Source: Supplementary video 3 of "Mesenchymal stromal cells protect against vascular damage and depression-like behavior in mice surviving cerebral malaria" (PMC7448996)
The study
The authors infect male C57BL/6 mice with the malaria parasite Plasmodium berghei ANKA, a model of cerebral malaria. From day 6 the mice get the antimalarial chloroquine, plus one intravenous dose of mesenchymal stromal cells (MSCs) or saline. They then examine brain vessels, inflammation and behaviour.

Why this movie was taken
It is the example of an infected mouse given chloroquine and MSCs; companion videos show an infected mouse given chloroquine and saline, and a control. The group is taken from where the text cites the video, as the caption gives only its number. It is intravital epifluorescence microscopy of the cortical surface of an anaesthetised mouse through a cranial window, 7 days after infection (20x water immersion objective). Leukocytes are labelled with rhodamine 6G; FITC-dextran was also injected to show the vessels. The video is greyscale, and which channel is shown is not stated. The first and last frames differ in view and brightness; the paper does not explain this. Scale bar 100 µm; frame interval not stated.

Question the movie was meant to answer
How do leukocytes interact with the walls of brain venules in an infected mouse given MSCs?

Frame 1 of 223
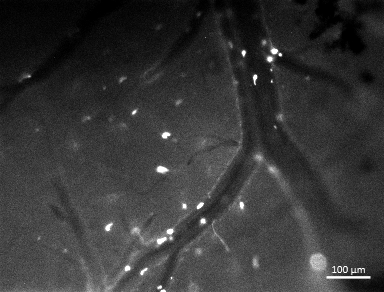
This is the surface circulation of the cortex, where a branched vessel, probably a pial venule, drains the capillary bed. Rhodamine 6G collects in mitochondria, so it marks leukocytes but not mature red cells; the blood-filled lumen is dark here, suggesting that this is the rhodamine channel rather than FITC-dextran. The faint lines along the vessel are probably dye taken up by wall cells. In healthy brain venules most leukocytes pass without stopping. In cerebral malaria, activated endothelium displays selectins, ICAM-1 and VCAM-1, which capture leukocytes, let them roll and then hold them by integrins, contributing to congestion and barrier damage. The movie asks how much of this persists on day 7, soon after chloroquine and MSCs were given.

At this moment the lumen is open and not packed with leukocytes, but compact labelled cells lie along the walls of the narrower branch and cluster where a side branch meets the trunk. Such positions suit rolling or adhesion, but one frame cannot separate those from slow passage; cells that stay put while others move would show adhesion. Labelled cells away from the large vessels may sit in capillaries, or in the tissue or meninges. An MSC effect needs the companion movies.

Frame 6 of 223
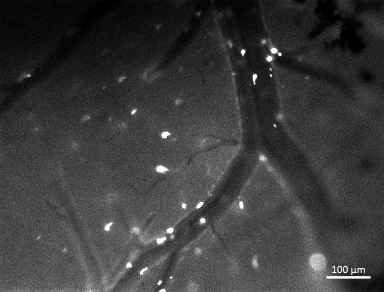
The venule is holding some leukocytes while letting others through. Most labelled cells along the narrower branch, at the side-branch cluster and over the trunk stay put, so they are firmly adherent for this interval, probably through integrins binding endothelial ICAM-1 or VCAM-1. Those over the trunk probably sit on its near wall.

At the fork, two leukocytes behave differently. The leading one fades from view within a few frames, perhaps swept into the trunk, while the follower advances about 35 µm in small steps along the pale tributary to the fork. That pace suggests rolling, with brief selectin bonds slowing the cell. Another cell low in the branch creeps a few micrometres toward the trunk. Both movements suggest converging flow, supporting a venule.

The earlier note treated thin lines as wall dye, but the bright one below the branch was gone by the next frame, leaving a dark small vessel: probably a fast leukocyte smeared during exposure, so that vessel is still perfused.

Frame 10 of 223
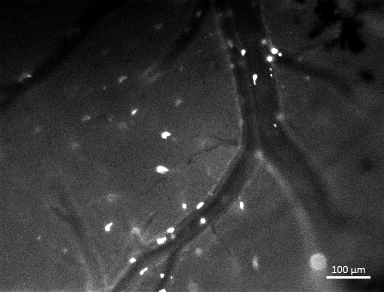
The venule wall is still carrying slow traffic past leukocytes that remain firmly attached. Near the bottom of the narrower branch, one leukocyte creeps about 15 µm along its edge, and another covers a similar distance in the small joining vessel while its close neighbours hardly move. Both head toward the trunk. Moving with the flow suggests slow rolling on short-lived selectin bonds, but without the frame interval, integrin-driven crawling remains possible.

The follower at the fork advances only another 13 µm or so, mostly early on, then nearly stalls and looks blurrier. Stronger wall bonds or slower flow at the junction could explain this, and it may be moving out of focus.

The pale stripe along the trunk above the fork probably marks cell-poor plasma between two merging streams, further support for a venule. The brightest cells along the branch, over the trunk and at the side-branch cluster have not moved, strengthening the case for firm adhesion.

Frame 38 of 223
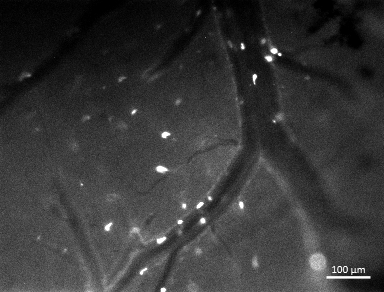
The venule is supporting rolling and firm adhesion side by side, and one cell passes from one to the other. Along the narrower branch, a leukocyte travels downstream in shrinking steps, passes a neighbour that stays fixed and ends just beyond it; another creeps roughly 30 µm behind. The leader is probably the lowest branch cell: that cell vanishes from its place between frames 20 and 21, when a second cell appears beside the creeping one about 100 µm downstream. If so, it broke free, was carried briefly by the stream and was caught again, so release need not end a cell's contact with the wall.

In the small joining vessel, a leukocyte advances about 50 µm along the wall and then leaves view. While it creeps, a bright streak briefly fills that vessel, probably a fast leukocyte in midstream. If so, flow is brisk and wall contact, not stagnation, slows the creeping cell.

Two small cells upstream of the side-branch cluster creep downstream until at least one abuts the cluster's lowest cell and can no longer be told apart, which fits accumulation at that site rather than simple release. The follower stalled at the fork has left, so it had not arrested there. Over the trunk, the upper bright cell is not firmly fixed: it creeps about 14 µm downstream.

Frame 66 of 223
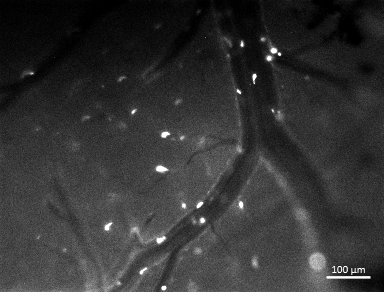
Rolling now carries a leukocyte from the narrower branch into the trunk. The creeping cell passes its fixed neighbour and seems to catch up with the slowed cell ahead; after they merge into one bent shape, one bright cell follows the wall around the bend past the fork, about 240 µm in under 20 frames. It quickens overall after a slow start, suggesting that wall bonds broke faster than they formed, or that shear or adhesion-molecule density changed along its path. Because it still hugs the wall, it probably rolled rather than entering free flow. A dimmer cell follows more slowly, perhaps the other one, but the contact hides which is which. This path strengthens the case for a converging venule.

The slowed cell therefore never arrested. Adhesion is nonetheless durable elsewhere: the fixed neighbour, other bright cells lower in the branch and the main side-branch cluster persist. On the opposite trunk wall, a small cell creeps roughly 25 µm downstream, mostly late, while another leukocyte enters the lower branch.

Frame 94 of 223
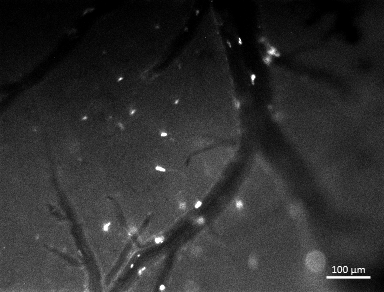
Leukocytes are still rolling at different speeds along the same venule wall while others hold fast. The bright roller covers about 80 µm up the trunk within five frames. On the same wall near the small tributary's mouth, a second leukocyte nearly pauses, then moves roughly 75 µm over about 19 frames, quickening overall. Its bonds probably last longer at first, or it meets slower flow at the junction. It may be the earlier dim follower, but a smear at the mouth means it could also have come from the tributary.

Another leukocyte moves along that tributary toward the trunk, showing that it is perfused and supporting venous drainage. In the lower branch, the newly entered cell creeps about 50 µm downstream, mostly late.

The small cell on the opposite trunk wall now hardly advances, suggesting stronger attachment. The branch's bright cells and side-branch cluster persist; the cluster's blur and the clearer small vessels reflect focus, not detachment or reperfusion.

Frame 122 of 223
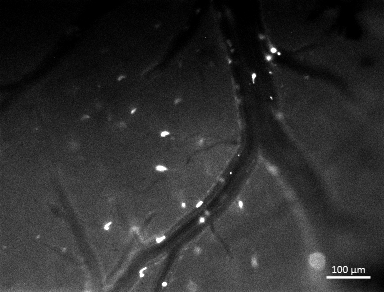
The venule wall is slowing some passing leukocytes and releasing others. One small leukocyte enters up the narrower branch, covers roughly 150-200 µm by frame 108, then advances only about 15 µm over the next 14 frames. A sudden brake on one cell while others move past suggests strengthening bonds, perhaps integrin engagement after selectin rolling, though it has not fully arrested. Another small cell pauses beside the fixed neighbour, then appears to roll on at about 5-8 µm per frame; identities are uncertain where spots lie close together. Low in the branch, a new leukocyte creeps about 45 µm and settles against a bright adherent cell, so that site may favour capture.

In the trunk, the upper bright cell creeps about 16 µm, then is gone from one frame to the next (113 to 114), as expected of abrupt detachment. On the opposite wall, a small cell creeps about 20 µm downstream, while another overtakes it, covers about 55 µm in four frames and then nearly stops.

In the pale tributary, a leukocyte comes into focus and advances about 50 µm toward the fork in the last ten frames, showing that this vessel carries cells into the trunk.

The other bright cells of the branch hold, and changed focus resolves the side-branch cluster into separate rounded leukocytes.

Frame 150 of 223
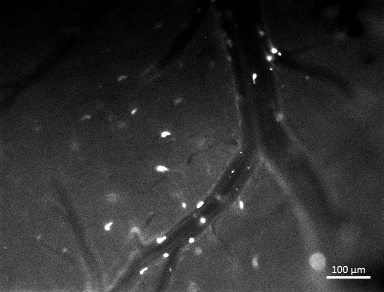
The venule is arresting some passing cells while releasing others that had been held. The small cell that braked in the narrower branch shifts only a few micrometres over 28 frames, so its bonds have probably progressed to integrin adhesion; another small cell near the bend also stays almost still. On the opposite side of the branch, one small arrival stalls while another moves past it.

Two leukocytes reach the fork along the pale tributary, one behind the other. Each brightens as it comes into focus, hesitates at the junction for two to four frames and is lost, the first by about frame 128 and the second between frames 144 and 145. Release at the same place suggests that faster merging flow there breaks their wall bonds.

On the trunk's opposite wall, the cell that had crept since the start travels about 100 µm in 12 frames, passes the side-branch cluster and is lost; the one ahead of it holds. In the small joining vessel, a leukocyte barely moves at first, then travels about 115 µm in uneven steps. Another leaves the adherent cell low in the branch and creeps roughly 65 µm downstream.

Rhodamine 6G also stains platelets (PMC1550823), so the smallest spots could be platelets. The brightest adherent cells and the side-branch cluster persist.

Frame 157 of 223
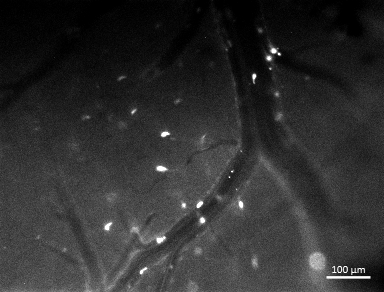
Two leukocytes leave the venule's lower branch in different ways, while the more established adherent cells hold. One on the wall just past the small joining vessel quickens, advancing roughly 35 µm in two frames toward a fixed neighbour, then is no longer seen at the next frame. Its elongated outline probably reflects smearing as it sped up, though stretching by shear is possible. A second, at the joining vessel's mouth, stays still for three frames and vanishes within the next two, suggesting abrupt release into the stream. Both exits fit bonds failing under flow, so even a motionless cell may be only briefly tethered.

Capture continues as well: a tiny spot, perhaps a platelet, appears beside the small braked one near the bend and stays there. On the trunk's opposite wall, a dim cell becomes visible and creeps about 15 µm downstream, consistent with slow rolling or crawling. The side-branch cluster and the branch's remaining bright cells are unmoved.

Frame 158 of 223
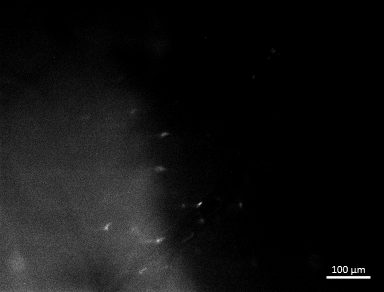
The venule shows no adhesion change that can be read here, because the brain surface is being shifted relative to the objective. A faint copy of the first view overlies the same surface displaced by about 700 µm: the round body at the end of the pale tributary, fixed until now, reappears that far from its old place. Tissue and cells dim together, too suddenly for detachment or lost perfusion. The dark part of the field probably lies beyond the exposed, stained cortex.

The fixed neighbour in the narrower branch, the bright cells lower down, the lower trunk cell and the side-branch cluster still show faintly at their old places. They are probably left from the part of the exposure before the move, so they show only that these cells were attached when it began. The small braked cells near the bend cannot be made out, but they were dim, so their loss is not evidence of release.

A faint streak about 30 µm long lies along the narrower branch. It could be a leukocyte smeared by fast flow, but motion of the view could look the same.

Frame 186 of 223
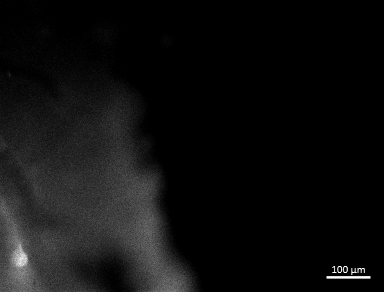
At least one leukocyte is still rolling toward the fork, although the trunk and its adherent cells have moved out of view. This is the same brain surface about 700 µm to one side: the wide branch, the pale tributary with its round end and a small dark vessel remain, now at the edge of the field. From about frame 174 to 186, a dim labelled cell on the wide branch's wall advances roughly 45 µm toward the fork, while a small spot in the dark vessel stays in place relative to the tissue. The motion is therefore the cell's own, at a pace like that of the slow trunk rollers, and it supports the wide branch as another venous tributary.

The round body also stays fixed to the tissue and looks smaller and sharper at the end, which fits refocusing. At nearly 40 µm across when blurred, it could be one or a few cells, a turn of the vessel or stained wall.

Nothing here shows whether the trunk's cells held or released. The glow ends at a ragged border, probably the edge of the exposed cortex, and does not spread, so it cannot be taken as dextran leakage.

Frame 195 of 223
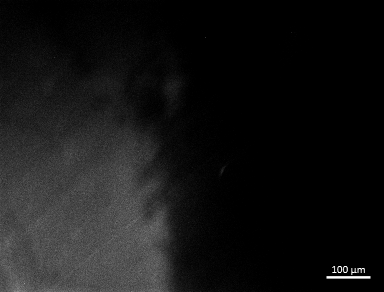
The leukocyte on the wide branch keeps rolling toward the fork until the view is moved away. The vessels, the teardrop-shaped round body and the surrounding tissue shift together by roughly 70 µm until frame 192, but this cell moves about 25 µm farther than the tissue by frame 190. It also becomes bright and sharp, so it is a compact labelled cell on or near the wall. At frames 191 and 192 motion stretches it too much for its path to be trusted.

As focus improves, the round body at the end of the pale tributary shrinks to a compact body about 14 by 25 µm at the end of a narrow strand. Its earlier width was therefore mostly defocus, and pooled tracer seems unlikely: this is probably one or two closely apposed leukocytes, held there since the first frame, though another stained cell is possible.

From frame 193 the view sweeps on and the cell and vessels are gone by the end. Diffuse, nearly featureless tissue fluorescence remains; an isolated short streak could be a leukocyte, but one frame cannot show it. Nothing here indicates detachment or leakage.

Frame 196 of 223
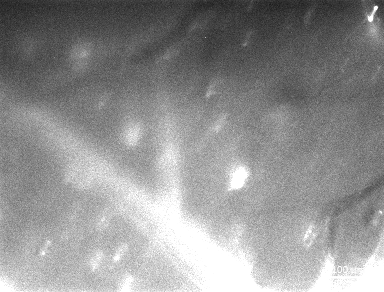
The view has jumped again, to a brighter field, so nothing here shows cells arriving or vessels filling. Tissue and vessels brighten together within one frame, too fast for leukocyte recruitment or dextran leakage, and probably reflecting a change of exposure, channel or field.

A broad bright band, joined by a narrower one, has the shape of a vessel with a tributary. If it is a vessel, its lumen is bright where the first venule's was dark, which might mean FITC-dextran in plasma. However, thin dark branching lines nearby could be blood-filled vessels without tracer signal, so stained wall or meningeal tissue out of focus remains possible.

Scattered bright bodies are probably labelled leukocytes in small vessels, tissue or meninges. Many are elongated or doubled along the same tilt, fitting motion during exposure better than crawling. The brightest, about 45 by 60 µm, is too large for one leukocyte unless blurred or saturated. One frame cannot show whether any of them adheres.

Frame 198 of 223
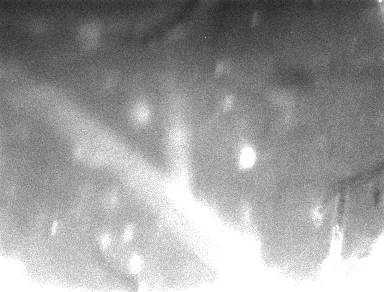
The labelled cells in this field hold their positions relative to one another, so none is seen rolling or being carried by flow. The whole scene, including the vessel-like band with its tributary, the scattered bodies and the thin dark branching lines, shifts together by roughly 45-50 µm, mostly in the last frame. This is the view or the brain moving, not cell crawling. As the motion changes, the doubled, tilted bodies become more compact, which supports smearing as the cause of their earlier shape.

These cells are probably leukocytes held in small vessels, tissue or meninges, but two frames are too few to call them adherent. The brightest stays very large and looks rounder, so saturation, blur or a cell cluster remains likely. No separate cell can be followed inside the bright band, so it says nothing about wall interactions there. The glow spreads along one edge of the field, across vessel and tissue alike, so uneven illumination explains it better than dextran leakage.

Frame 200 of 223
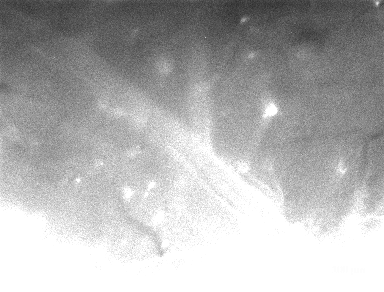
The labelled cells keep their places relative to one another, so the vessels show no rolling or release here. Cells, the bright band with its tributary and the dark lines shift together, slightly at first and then by over twice the brightest body's length, which is movement of the view or brain.

Refocusing now shows where some cells lie. Several labelled bodies line the dark curved vessel beside the bright band, and one body resolves into two spots, probably leukocytes in or beside a small blood-filled vessel. The brightest body tightens into an angular shape with a faint strand, so blur had enlarged it; one cell or a small cluster remains possible. A rounded body also becomes visible beside the bright band, and fine parallel lines along the band could be vessel wall or meningeal layers. Neither shows adhesion.

Correcting the last note, the glow's ragged edge moves with the tissue, so fixed uneven illumination cannot fully explain it. Stained meninges, damaged tissue or pooled dye are possible, but it does not visibly spread through tissue, so leakage is not shown.

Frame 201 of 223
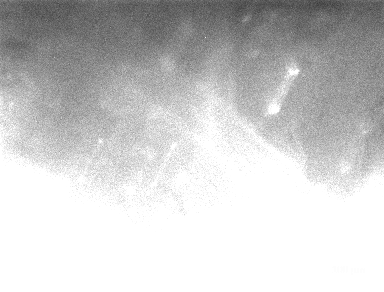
The brightest labelled body has neither divided nor sent out a process, and it was not swept along a vessel. It now appears as two bright ends joined by a paler streak, with one end almost where the body was and the other two to three times its length away. Several other labelled cells show the same length and tilt of smear or doubling, including one of the pair beside the dark curved vessel. Cells in separate places would not roll or flow identically, so the brain or view probably jumped within one exposure, with a pause before and after. This says nothing about adhesion or flow.

The glow's ragged edge is displaced in about the same direction and by a similar distance, supporting a source fixed to the tissue or meninges rather than dextran spreading outward. The dark curved vessel and the lines along the bright band are now largely lost in saturation and blur, which is not evidence of altered perfusion.

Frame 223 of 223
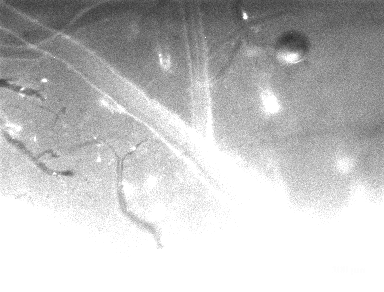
Small vessels here are carrying some labelled cells while others stay put. Once the view has settled, a labelled cell, or a closely apposed pair, leaves the edge of the brightest body and can be followed for about 40 µm along one line in frames 212-218. It then stretches into a streak and is gone by frame 220. Slow travel, brief pauses and a sudden exit fit wall contact followed by release in a small vessel. The body itself holds its place, but its identity stays uncertain.

In the thin, dark, branched vessels, some spots change position between frames, suggesting that blood still moves there, while others persist.

Sharp paired lines now edge the broad band and its tributary, favouring stained vessel walls. No leukocyte rolls along it, and an elongated cluster stays on one edge, perhaps adherent leukocytes or resident wall cells. A pial arteriole is a reasonable guess: leukocyte contacts in pial vessels are confined to venules in a mouse stroke model (PMC8818753), but the flow direction is not visible. The glow does not spread through the tissue, so leakage remains unshown. An MSC effect still requires the companion movies.

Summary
A pial venule drains cortical blood through converging branches, and its wall sorts passing leukocytes: probable selectin bonds let some roll, while integrin binding probably holds others. From frame 1 to 157 the lumen stayed open. About seven bright leukocytes held their places on the narrower branch, lower trunk and side-branch junction, while others moved past them. Rollers crept up the branch (frames 10-38), and one rounded the bend into the trunk (by frame 66) and continued up it (by frame 94). A small cell braked near the bend by frame 122 and barely moved by 150. Attachment was partly reversible: a branch cell left its place at frame 21 and was probably recaught about 100 µm downstream, the upper trunk cell was lost between frames 113 and 114, an opposite-wall cell that had crept since frame 1 sped away in frames 130-142, and two more left the branch by frame 157. Two leukocytes came along the pale tributary, paused at the fork and were lost there (by about frame 128, and at 144-145). From frame 158 the view was shifted about 700 µm along the same surface; one leukocyte still rolled toward the fork on the wide branch (frames 174-190), but the trunk's later fate is unknown. By frame 223, in a different view, moving spots in small vessels suggested continuing flow, with no visible spread of dye.

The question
The movie answers partly. In this mouse, leukocytes roll, pause, adhere and sometimes release on the same venule wall, without blocking it. Persistent adhesion is clearest by comparing frames 1, 66 and 157; rolling by frames 38-94 and 174-190; braking by frames 108-150; release by frames 113-114, 130-145 and 150-157. In a mouse stroke model, pial venules use selectins for rolling and ICAM-1 with CD18 integrins for firm adhesion (PMC8818753), so the same division is likely here but is not shown. So venular interactions persist on day 7 after chloroquine and MSCs. Of the companion movies, the first shows wide venules holding dozens of labelled cells in place while blood streams past, far more than here; the second shows few bright cells. The first is probably the saline-treated infected mouse, but the files do not say so. The contrast fits fewer adherent cells after MSCs, yet it is one field per animal with vessels of different size, so it cannot prove an effect. Without the frame interval, rolling speed, flux and the usual timed definition of adhesion cannot be calculated. Frames 193-223 add little, since no wall interaction can be followed in the broad vessel.

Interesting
Leukocytes persist or gather at particular sites, especially the side-branch junction, while others pass nearby wall (frames 1-157). Small cells crept up to the junction cluster (frames 10-38), and a new arrival settled against an adherent branch cell (frames 97-108). Local shear, patches of ICAM-1 or VCAM-1, or capture by cells already attached could create these sites. The persistence is clear; the cause is a guess. Flow mapping, staining of the same vessel and integrin-blocking antibodies would test it.

One tributary at the fork looks pale and seems to feed a pale stripe into the trunk (frames 1-157), yet leukocytes move slowly along it and are lost at the fork (frames 1-16 and 112-145). It may carry cell-poor plasma, perhaps because anaemia or upstream capillary blockage lowers red-cell entry. Confidence is low: on refocusing it narrows to a thin strand (frame 192), so defocus and stained walls explain part of its look. Labelled red cells with separately recorded dextran would show this.

Tiny spots stall near the bend (frames 122-157), and one brightens abruptly beside another at frame 154. They could be platelets caught on activated endothelium, which could help tether leukocytes. Confidence is low, because size alone cannot identify them. Anti-CD41 and anti-CD45 labelling, then platelet depletion, would test this.

